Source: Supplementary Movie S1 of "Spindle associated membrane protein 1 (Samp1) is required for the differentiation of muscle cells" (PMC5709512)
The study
The authors made stable lines of mouse C2C12 myoblasts (muscle progenitor cells) expressing short hairpin RNAs against Samp1, a transmembrane protein of the inner nuclear membrane, and test what Samp1 does in these cells and in their differentiation into myotubes.

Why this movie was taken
It is part of the basic description of the knockdown lines. Three panels, left to right: control shRNA (scrambled sequence), Samp1 sh1 and Samp1 sh2 (two different hairpins against Samp1). Cells were grown to confluence in proliferation medium (20% fetal bovine serum); differentiation is started by a shift to medium with 2% horse serum. This appears to be the 6 h Day 1 recording. Phase contrast, 20x objective, no fluorescent marker. The printed clock runs from 0 to 360 min; the frame interval is not stated. No scale is given for the movie.

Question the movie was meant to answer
How do cells of the two Samp1 shRNA lines move over several hours, compared with control cells?

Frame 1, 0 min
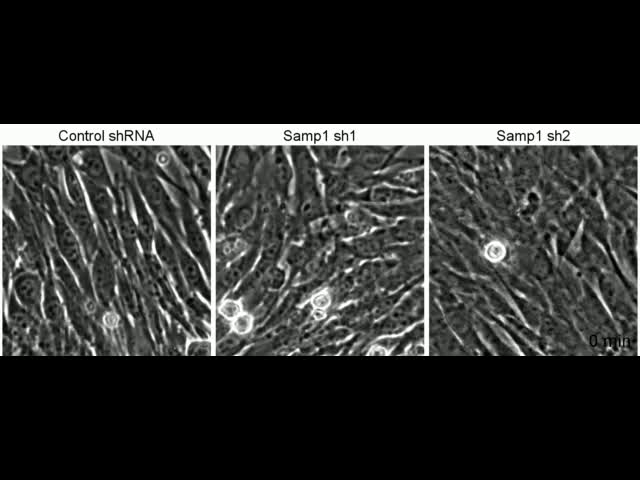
C2C12 myoblasts are mononucleate muscle progenitors that crawl by actin-driven protrusion and actomyosin contraction. When crowded they align side by side, and when serum is withdrawn they leave the cell cycle and fuse into myotubes. Samp1 sits in the inner nuclear membrane; in other work it associates with lamins, emerin and the SUN proteins of the LINC complex, which couples the nucleus to the cytoskeleton. Losing it could therefore alter how a cell positions its nucleus, polarises and migrates, and the movie tests whether two independent hairpins change movement relative to scrambled shRNA.

At the start all three populations are essentially confluent, so any migration will mean sliding past neighbours. Control cells are spindle-shaped and share one long axis, their thick edges refracting brightly beside flatter cells whose nuclei show dark nucleoli. The sh1 cells also align locally, but their axis turns across the field; sh2 cells are mostly elongated along a diagonal, with a flatter, less ordered patch. Such domains also occur in normal confluent myoblasts, so one field per line cannot tie the difference to Samp1. The few rounded, refractile cells could be in mitosis or detaching and dying. No unmistakable multinucleated myotube is visible, and speed cannot be judged yet.

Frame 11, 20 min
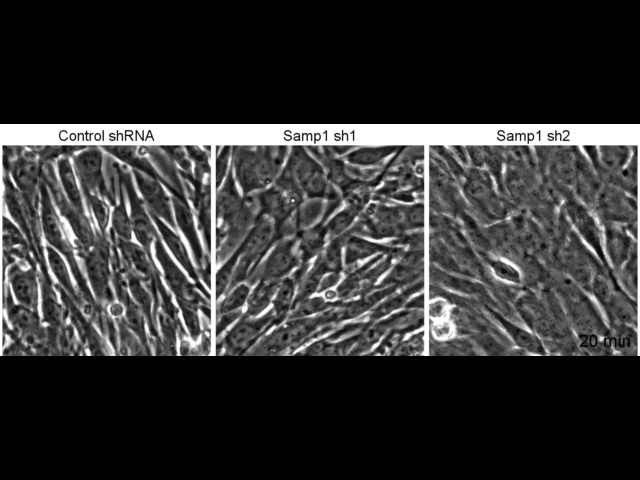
Myoblasts in the two knockdown lines are rounding up and respreading within the sheet, so cell division now seems a better explanation than death for several of the rounded cells. In sh2, a rounded cell appears near the edge by 10 min and is two touching rounded bodies by 20 min, most likely a division. That is quick for a whole mitosis, so it may have entered the field already rounded. Another sh2 cell stretches from a ball into a spindle along its neighbours' axis, probably as integrin adhesions re-form. In sh1, a touching rounded pair persists to 15 min, then gives way to flat cells with visible nucleoli, as expected of daughters respreading. A second sh1 cluster leaves a small refractile body that could be a shrinking cell.

Control cells shift edges but keep their shared axis, and one rounded cell stays rounded. The sh1 sheet rearranges most: patches of flat cells slide relative to their surroundings about twice as far per 5 min as in control, whereas sh2 patches move no farther than control. Respreading explains part of the sh1 change, but the motion is spread across the sheet. Because the two hairpins differ, it cannot yet be assigned to Samp1.

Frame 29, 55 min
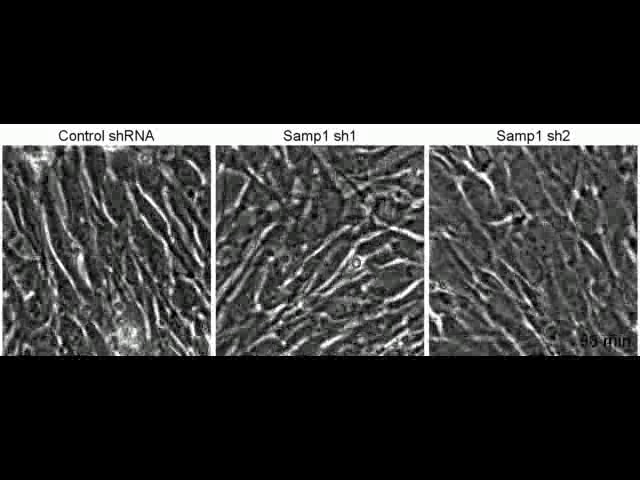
The dividing sh2 cell is finishing its return to the sheet, which strengthens the division reading. Its two touching rounded bodies flatten between 25 and 35 min, and angular, spread cells occupy that edge, probably as new adhesions pull out each daughter. The nearby lens-shaped cell narrows into a spindle along its neighbours' axis and is hard to tell from them by about 35 min.

The sh1 myoblasts reorganise most: short, crossing edges give way by 45–55 min to long, curved bundles around the disordered patch, as expected if cells slide and align by contact guidance. Flat sh1 patches move nearly twice as far per 5 min as control patches, and sh2 patches only about half as far. The sh1 sheet is therefore faster in this field, but the second hairpin does not reproduce it. A small refractile body, probably debris or a dying cell, shifts little until 40 min, then travels quickly with the adjacent edges, so the sh1 motion is uneven.

Control cells slide while keeping their axis; the rounded cell I called stable loses its bright rim by 25 min, and a refractile cluster appears nearby by 50. Compression hides the nuclei, so nuclear positioning cannot be judged.

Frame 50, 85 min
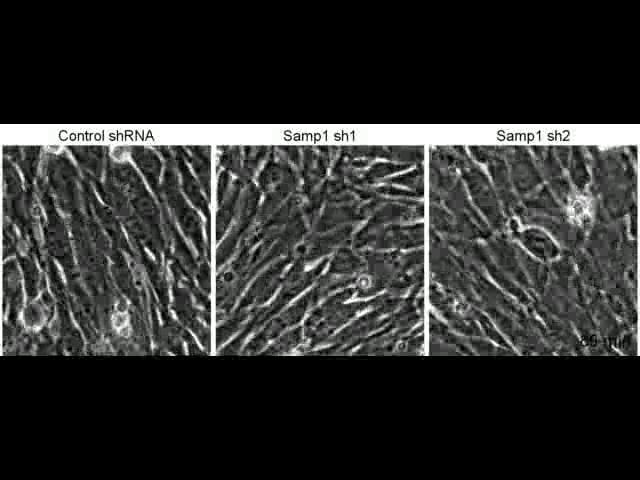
Myoblasts in all three sheets keep rounding up, probably because some are still cycling, although death remains possible. Mitotic rounding would loosen focal adhesions while cortical actomyosin and osmotic pressure lift the cell. In sh2, a lens-shaped cell with a bright rim stands out by 85 min, still stretched along its neighbours' axis, as expected early in rounding. Another sh2 cell becomes a ragged, refractile mass around 70 min and only partly compacts. Its irregular surface fits blebbing death at least as well as division, and no daughters are visible. A third, at the sheet's edge, is bright from about 60 to 75 min, then respreads or leaves the field.

Control cells also round at two edge sites by 60 min and persist, and a third control cell draws in from a flat shape to a thick-rimmed, still tethered polygon by 85 min, in step with the sh2 lens. Rounding is therefore not specific to Samp1 loss.

The sh1 cells break their long curved bundles into shorter, more nearly parallel edges, probably by sliding past each other, and still move about one and a half times as far as control patches. Their small refractile body now moves little overall and partly reverses, so it is a poor guide to migration.

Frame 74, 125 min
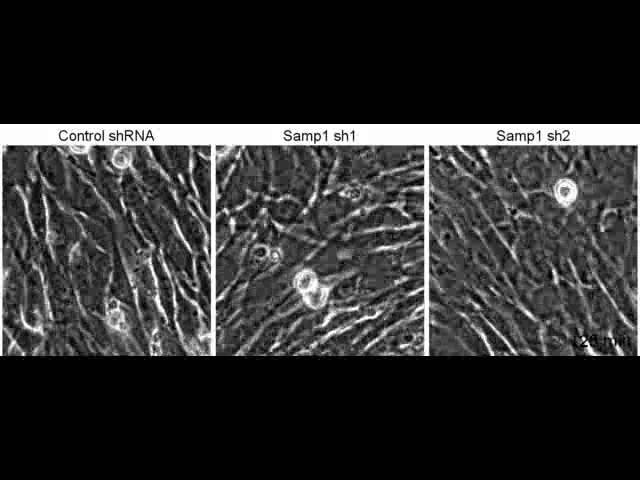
Myoblasts in all three sheets complete divisions, which settles the sh2 lens-shaped cell as mitotic. It is a ball by 90 min and a touching pair by 100 min, and its daughters are lost among flat neighbours by 110 min. They separate roughly along the mother's former long axis, as in other cells, where adhesions and retraction fibres are thought to cue the spindle (PMC7521479). A control cell follows the same course, a ball by 90 min and a pair by 100, but its pair lies oblique to its neighbours and flattens only from about 115 min. In HeLa cells Samp1 associates with the mitotic spindle and its depletion prolongs metaphase (PMC5963844); this sh2 cell shows no obvious delay, although one division cannot test that.

In sh1, a cell stands as a single large ball at 120 min and is two touching bodies at 125, so it divides too, and its daughters lie across the local cell axis.

The ragged sh2 cell compacts into a small, smooth refractile ball by 105 min and stays undivided. Shrinkage and death remain likely, but late mitosis is possible. Neighbouring sh1 cells keep realigning, and their flat patches still move about 1.6 times as far as control's; sh2 patches do not.

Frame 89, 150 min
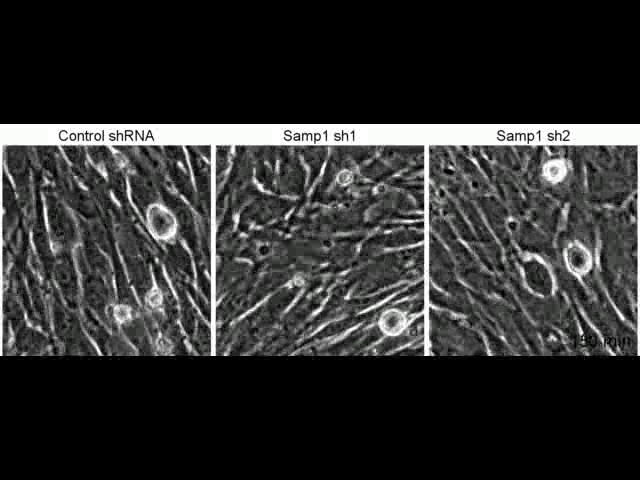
Myoblasts in all three lines are entering mitosis, so the sheets keep proliferating despite crowding, and Samp1 knockdown does not block rounding. A control cell thickens into a lens by 140 min and is almost round by 150; an sh1 cell goes from lens to ball between 140 and 145 min. In sh2, one cell draws in from a narrow lens to a bright oval by 150 min, while its neighbour lifts a thick, curved rim at 145 and is a closed lens by 150. At this speed, CDK1-driven adhesion loss and cortical stiffening are the probable cause, though none of these cells has yet divided.

The sh1 daughters flatten from about 135 min and merge into the sheet by 140, within 15 min of first appearing as a pair, so re-adhesion after mitosis is not visibly slowed. The compact sh2 ball remains undivided, so death or a mitotic arrest is more likely than a normal late mitosis. Control cells also include ragged, refractile bodies: one retracts from a granular, flat patch at 125–130 min and then shrinks, so probable death is not confined to knockdown. Flat sh1 patches still move about 1.4 times as far as control's, and sh2's slightly less far.

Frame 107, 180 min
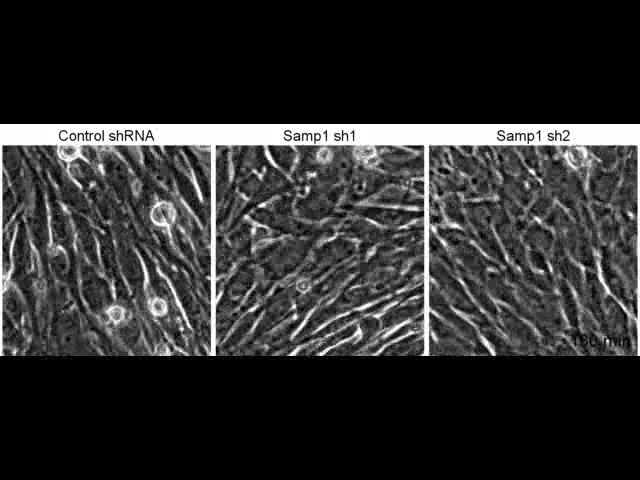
Myoblasts in both knockdown lines complete division, so Samp1 depletion at the level achieved here does not prevent cytokinesis. The sh2 oval becomes a ball by 155 min and a pair by 160; its neighbour rounds by 160 and pairs by 165. The sh1 ball elongates at 160 and pairs at 165. All three pairs lie within about 20° of the local cell axis, as expected if cortical adhesion cues orient the spindle. Anaphase and actomyosin-ring constriction probably fill the fast step, and the daughters flatten within about 5–15 min as adhesions re-form.

The control cell also splits along its axis, by 160 min, but one daughter flattens from 165 while its sister stays round at the same site to 180. Respreading is therefore not slower in the knockdowns, though these are single cases.

The compact sh2 ball never divides: it turns larger, dimmer and ragged from 155 min, which fits swelling and membrane failure in a dying cell, although partial respreading is possible. Two control refractile bodies also persist undivided. Flat sh1 patches still move about one and a half times as far as control's and sh2's do not, so faster movement belongs to one hairpin line only.

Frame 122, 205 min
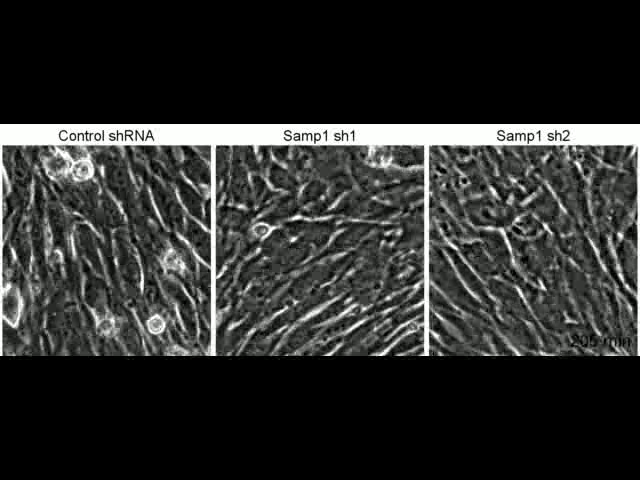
The sheets are still turning over cells, and the control sheet again contains the clearest probable deaths. The late control sister, round at one site since the split, loses its bright rim between 185 and 190 min and merges with stretched neighbours by 195, probably as integrin adhesions re-form. Its respreading was therefore delayed by about 25 min relative to its sister, but not blocked. A ragged, refractile mass stands nearby at 200. Such a sudden appearance suggests blebbing or a dying cell drifting in. Another control body becomes ragged and dims, while a compact ball stays undivided.

In sh1, short crossing edges give way to a long, thin one by 195. The small round body at its end through 205 is smaller than a nucleus and has drifted in this area since at least 150, so it is probably a vacuole or debris held at a cell tip rather than a rounding cell. Flat sh1 patches still move nearly twice as far as control's. In sh2, the swollen undivided cell passes beyond the upper edge of the field or flattens by 190, and the neighbouring cells shift without losing their main axis, no faster than control.

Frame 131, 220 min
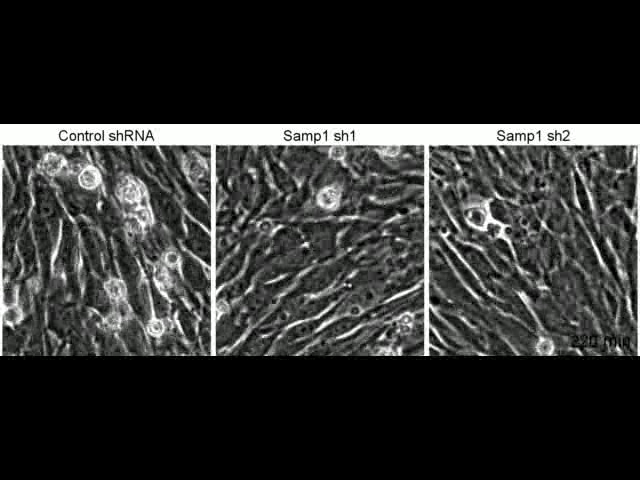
Control myoblasts are both dividing and accumulating probable dying cells. The bright oval at the sheet's edge becomes a stacked pair by 215 min along the local axis, most likely after cytokinesis, and only one rounded body remains distinct at 220. Elsewhere a ragged mass appears by 210, joined by a smooth ball at 215 that turns lobed within 5 min. This fits blebbing driven by cortical contraction in dying cells, although loose cells drifting in, or a division, remain possible.

In sh1, the bright frame around the small sphere dims while the sphere itself stays much the same, as expected if the cell tip holding it flattens. A new refractile body, ragged at 215 and round by 220, is abrupt enough to have drifted in, but rapid rounding is possible. An sh2 cell lifts its margins from about 205 and contracts by 220 into an angular body still tethered by bright processes, so contraction probably outpaces adhesion release; mitosis or injury could follow. Flat control patches now move at least as far as sh1 ones, probably because rounding cells tug or vacate their neighbours, and sh2 patches move least.

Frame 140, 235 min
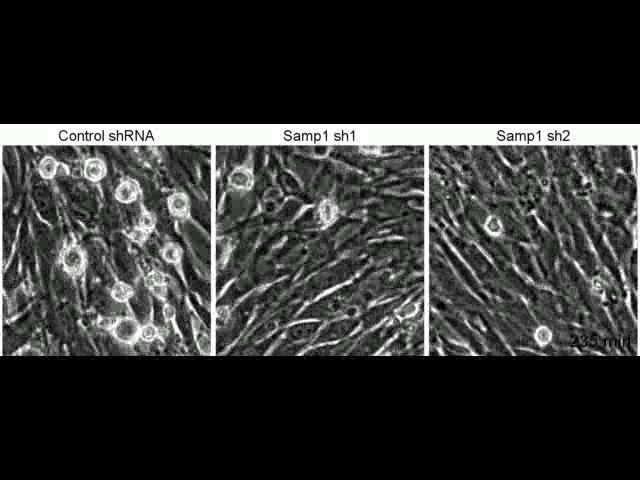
Control myoblasts are rounding faster than they respread, so about fourteen refractile bodies now stand on the sheet. Near its lower edge a flat cell outlined at 225 min is a thick oval by 230 and the largest ball by 235, and a large oval appears further inside the sheet within the last 5 min. That speed fits mitotic rounding, but neither has divided. The ragged mass resolves by 225 into a larger ball and two small touching bodies. The small ones turn irregular rather than flattening, so blebbing death is likelier than daughter cells, while the larger ball becomes smoother and could still be mitotic. A fraction of C2C12 cells is known to die by apoptosis early in differentiation (PMC7206035), which may contribute.

The tethered sh2 cell compacts by 225 and is a free-looking ball by 230, probably as its last adhesions release. This favours mitotic rounding, though its small size leaves injury possible. The sh1 ball turns ragged without dividing, and another appears at 235. Neighbouring knockdown cells keep their alignment, with no clear gain in speed over control.

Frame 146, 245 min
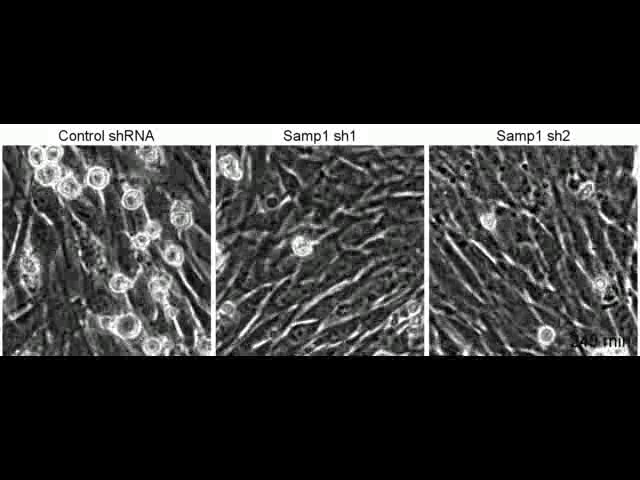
Loosely attached control cells are probably being carried over the sheet, because refractile bodies now move and regroup faster than adherent myoblasts crawl. The large control oval disappears from its site by 240 min, leaving flat cells and no visible daughters. In the same step several bodies, some ragged, crowd around a ball at the sheet's edge, and by 245 they are smoother and regrouped. I read the oval as possible mitotic rounding, but its equally abrupt loss makes a loose cell passing through more likely, although very rapid respreading is possible. Most other control balls persist without visibly dividing, including the largest one near the lower edge.

The ragged sh1 ball draws in while still tethered at 240, then a rounder body lies about one and a half ball diameters away at 245. If it is the same cell, its adhesions probably released. The once-tethered sh2 ball turns small and ragged, then angular, without dividing, so injury or partial respreading now seems likelier than mitosis. The knockdown sheets stay aligned around these bodies, so their displacement should not count as migration.

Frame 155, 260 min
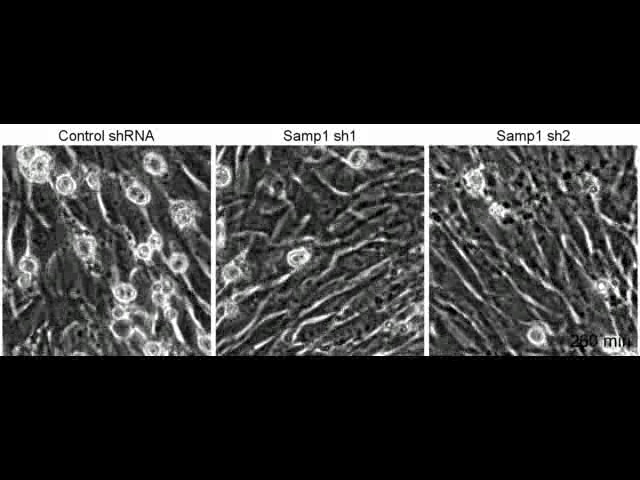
Control myoblasts are still dividing while others lose attachment. The largest ball near the lower edge, round since 235 min, is replaced at 250 by two touching balls of similar size beside a small body that was already there. By 260 one has opened and the other thinned to a ring, as expected of daughters respreading about 10 min after cytokinesis. The pair lies across the local cell axis, so the axis does not always set the division plane in control cells.

A flat, granular control spindle instead draws in from about 250 min into a ragged body by 260, leaving beaded strands along its old axis. Actomyosin is probably pulling it in faster than its adhesions release. The rough surface and beading favour injury or early apoptosis over mitosis, though no marker confirms this. Another control ball becomes an oval with two dark internal spots by 255; anaphase is possible, but no furrow follows by 260.

The sh1 ball looks two-lobed at 250 but is a single oval at 260, so division is unproven. In sh2 the angular body shrinks and turns ragged, weakening the respreading reading, and a new refractile body beside it roughens within 5 min. Flat neighbours in both knockdowns stay aligned, with no gain in speed over control.

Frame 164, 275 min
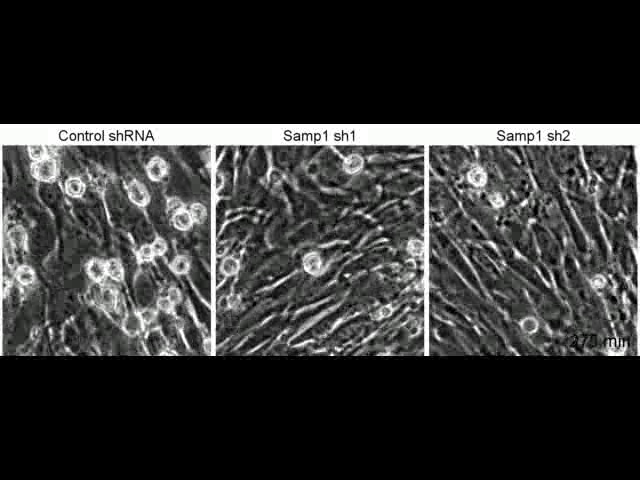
Control myoblasts are completing retraction into rounded shapes, while the daughters near the lower edge have flattened by 265 min. The granular spindle I read as probably injured compacts by 265 min and is a smooth, bright-rimmed oval by 270, its beaded strands mostly gone. That weakens injury and favours mitotic rounding, the strands probably being retraction fibres. The two-spotted cell becomes smaller and lobed by 270 without clear daughters, and another control oval keeps two dark spots from 265 to 275 without splitting, so such spots are not good evidence of anaphase. By 275 the former spindle and the lobed cell have met as a touching pair: two bodies were already there at 270, so no division is needed. A ragged mass also lies beside them. At the sheet's edge, another control spindle draws into a granular body by 270, apparently repeating the same retraction, and two smooth balls resolve from a ragged mass by 265.

In sh1, a ragged body becomes a smooth ball, while the larger ball shifts without dividing. In sh2, one ragged body also smooths, so roughness alone is a poor sign of death. Flat knockdown cells stay aligned, with no gain in speed over control.

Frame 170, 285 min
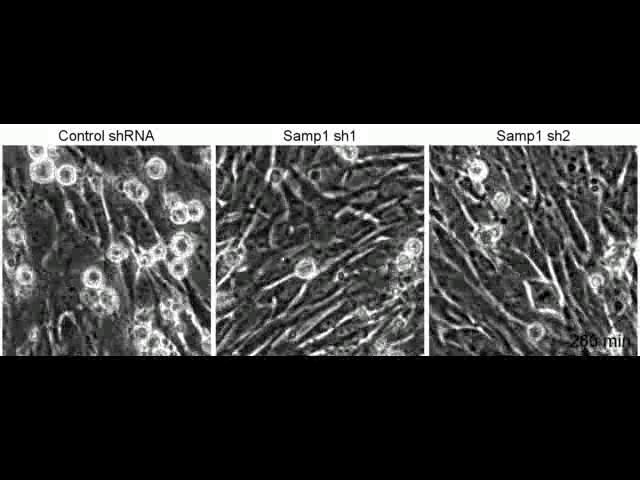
Poorly attached myoblasts keep regrouping, and sh2 now joins the control sheet in gathering ragged bodies. In control, the touching pair separates by 280 min: the former spindle stays round while the lobed cell turns angular, then more rounded as it moves farther away by 285. Contact was brief and neither flattened, as expected of two loosely attached neighbours. The adjacent ragged mass becomes granular by 280 and a lobed cluster by 285, consistent with blebbing or several loose cells regrouping. At the sheet's edge, a larger ball appears beside a persistent smaller one, so arrival seems likelier than an equal division.

In sh2, two thick edges at 280 become a four-sided outline by 285, probably a flat cell whose margins are lifting under actomyosin tension, though a gap framed by neighbours is possible. Ragged bodies appear nearby, from injury or drift. The central sh1 ball shifts without dividing. Flat knockdown cells keep their alignment, with no clear gain in speed.

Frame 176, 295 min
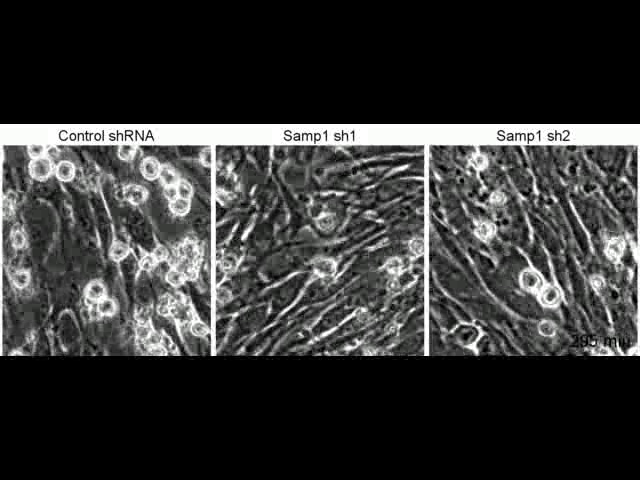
An sh2 myoblast rounds up and almost certainly divides, so the four-sided outline was a cell and not a gap framed by neighbours. It draws into a smaller, thick-rimmed body by 290 min, still tethered to bright edges along the local axis, and two touching, similar-sized balls occupy its site at 295. The pair lies along that axis, as in the earlier divisions. Cortical contraction has probably outpaced the release of the last adhesions, so the cell goes from angular to split within 10 min with little visible time as a ball. Another angular, bright-rimmed outline at the sheet's lower edge may be the next cell to round.

In control, a large ball elongates and turns granular by 290, then a lobed, ragged mass occupies its site. Blebbing death is likeliest, although loose cells could have joined it. Elsewhere, a ragged control cluster resolves into a smooth ball beside its neighbour.

The central sh1 ball becomes irregular, perhaps starting to respread, without dividing. Knockdown cells keep their alignment, with no clear gain in speed.

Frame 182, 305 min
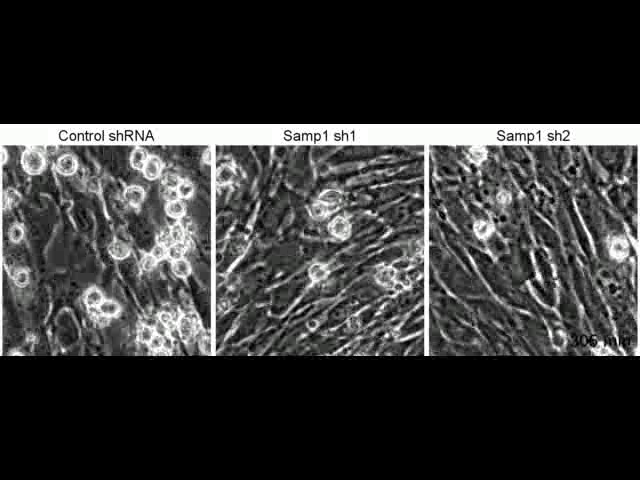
The sh2 pair gives way to stretched outlines within 5 min, but it is not yet clear that these are its daughters respreading. At 300 min a small lens and a trailing edge occupy the site, and by 305 bright edges enclose long, pointed outlines along the axis of the division. Earlier daughters dimmed as they flattened; these edges brighten, so they could be daughters elongating on new integrin adhesions or a neighbour lifting its margins. The angular sh2 outline I expected to round is gone by 300, so it flattened or left the field.

In sh1, the pale, granular body among the flat cells gives way by 300 to touching refractile bodies, which separate slightly by 305. Division is possible, but they overlap and appear to number three, so loose cells gathering also fits. The central ball smooths and stays tethered, weakening my respreading reading.

In control, a ragged mass resolves into several distinct balls, so part of it was probably clumped loose cells rather than one blebbing cell. The touching pair persists without flattening, with a smaller body beside it. Flat knockdown cells keep their alignment, with no clear gain in speed over control.

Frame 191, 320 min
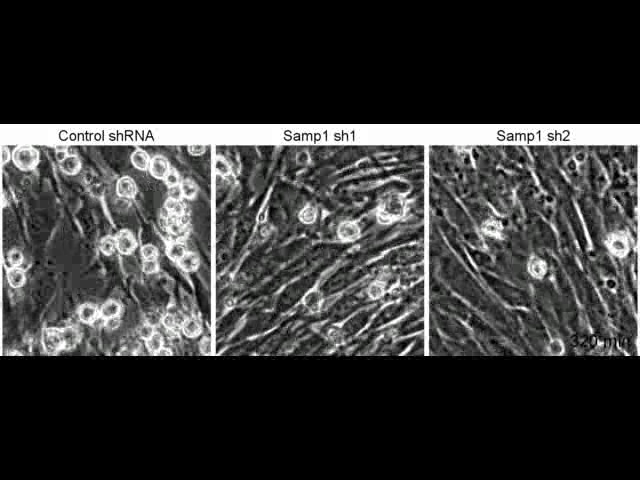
Myoblasts keep withdrawing from the sheet and rounding up. At the sh2 division site, the upper of the bright-edged outlines gives way by 310 min to a single ragged body that compacts by 315 and is a smooth ball by 320, while the lower edges fade. Daughters would not normally re-enter mitosis so soon, so this is probably a neighbour whose margins had lifted, or a daughter that failed to hold its new adhesions.

In control, a flat cell with an arched margin fills with refractile granules by 315, and rounded bodies occupy its site at 320. Rapid actomyosin retraction fits, leading to mitosis or injury. Two well-separated control balls also come to touch by 320, so contact alone cannot identify daughters.

The central sh1 ball loses its bright rim and turns angular between spindle-like processes, probably respreading as adhesions re-form. The sh1 cluster separates into distinct bodies, one of them leaf-shaped, favouring loose cells of which some may be re-attaching. Flat knockdown cells stay aligned, with no clear gain in speed over control.

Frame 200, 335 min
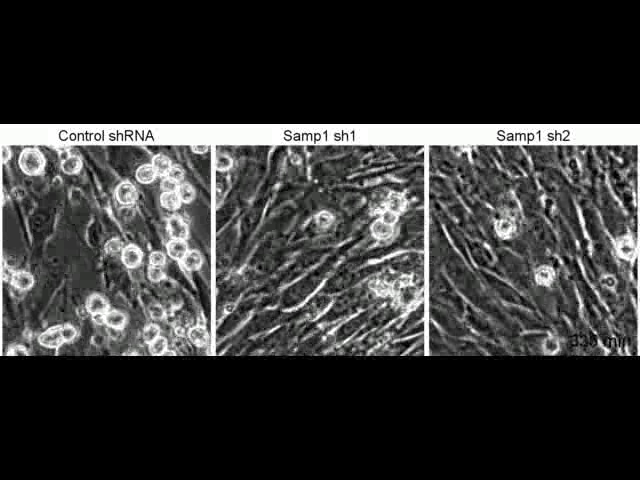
An sh1 myoblast finishes rejoining the sheet, which supports my respreading reading. The angular cell between spindle-like processes loses its outline by 325 min, and long, thin edges along the local axis occupy its site by 330. Integrin adhesions and actin protrusion are probably pulling it out along its neighbours, so Samp1 depletion at this level does not prevent re-adhesion.

Other sh1 cells stay loose. A larger ball shifts about its own diameter to join two balls resolved from a ragged mass, making a touching trio by 330; cells gathering explains this better than division. A smaller ball below them becomes a granular patch by 325 and gains a ragged neighbour by 335, which fits blebbing death or a neighbouring cell retracting.

Control clumps again resolve into separate balls, confirming that raggedness often means crowding. In sh2, a ragged body compacts by 325 but roughens again by 335, without dividing. Flat knockdown cells stay aligned, with no clear gain in speed.

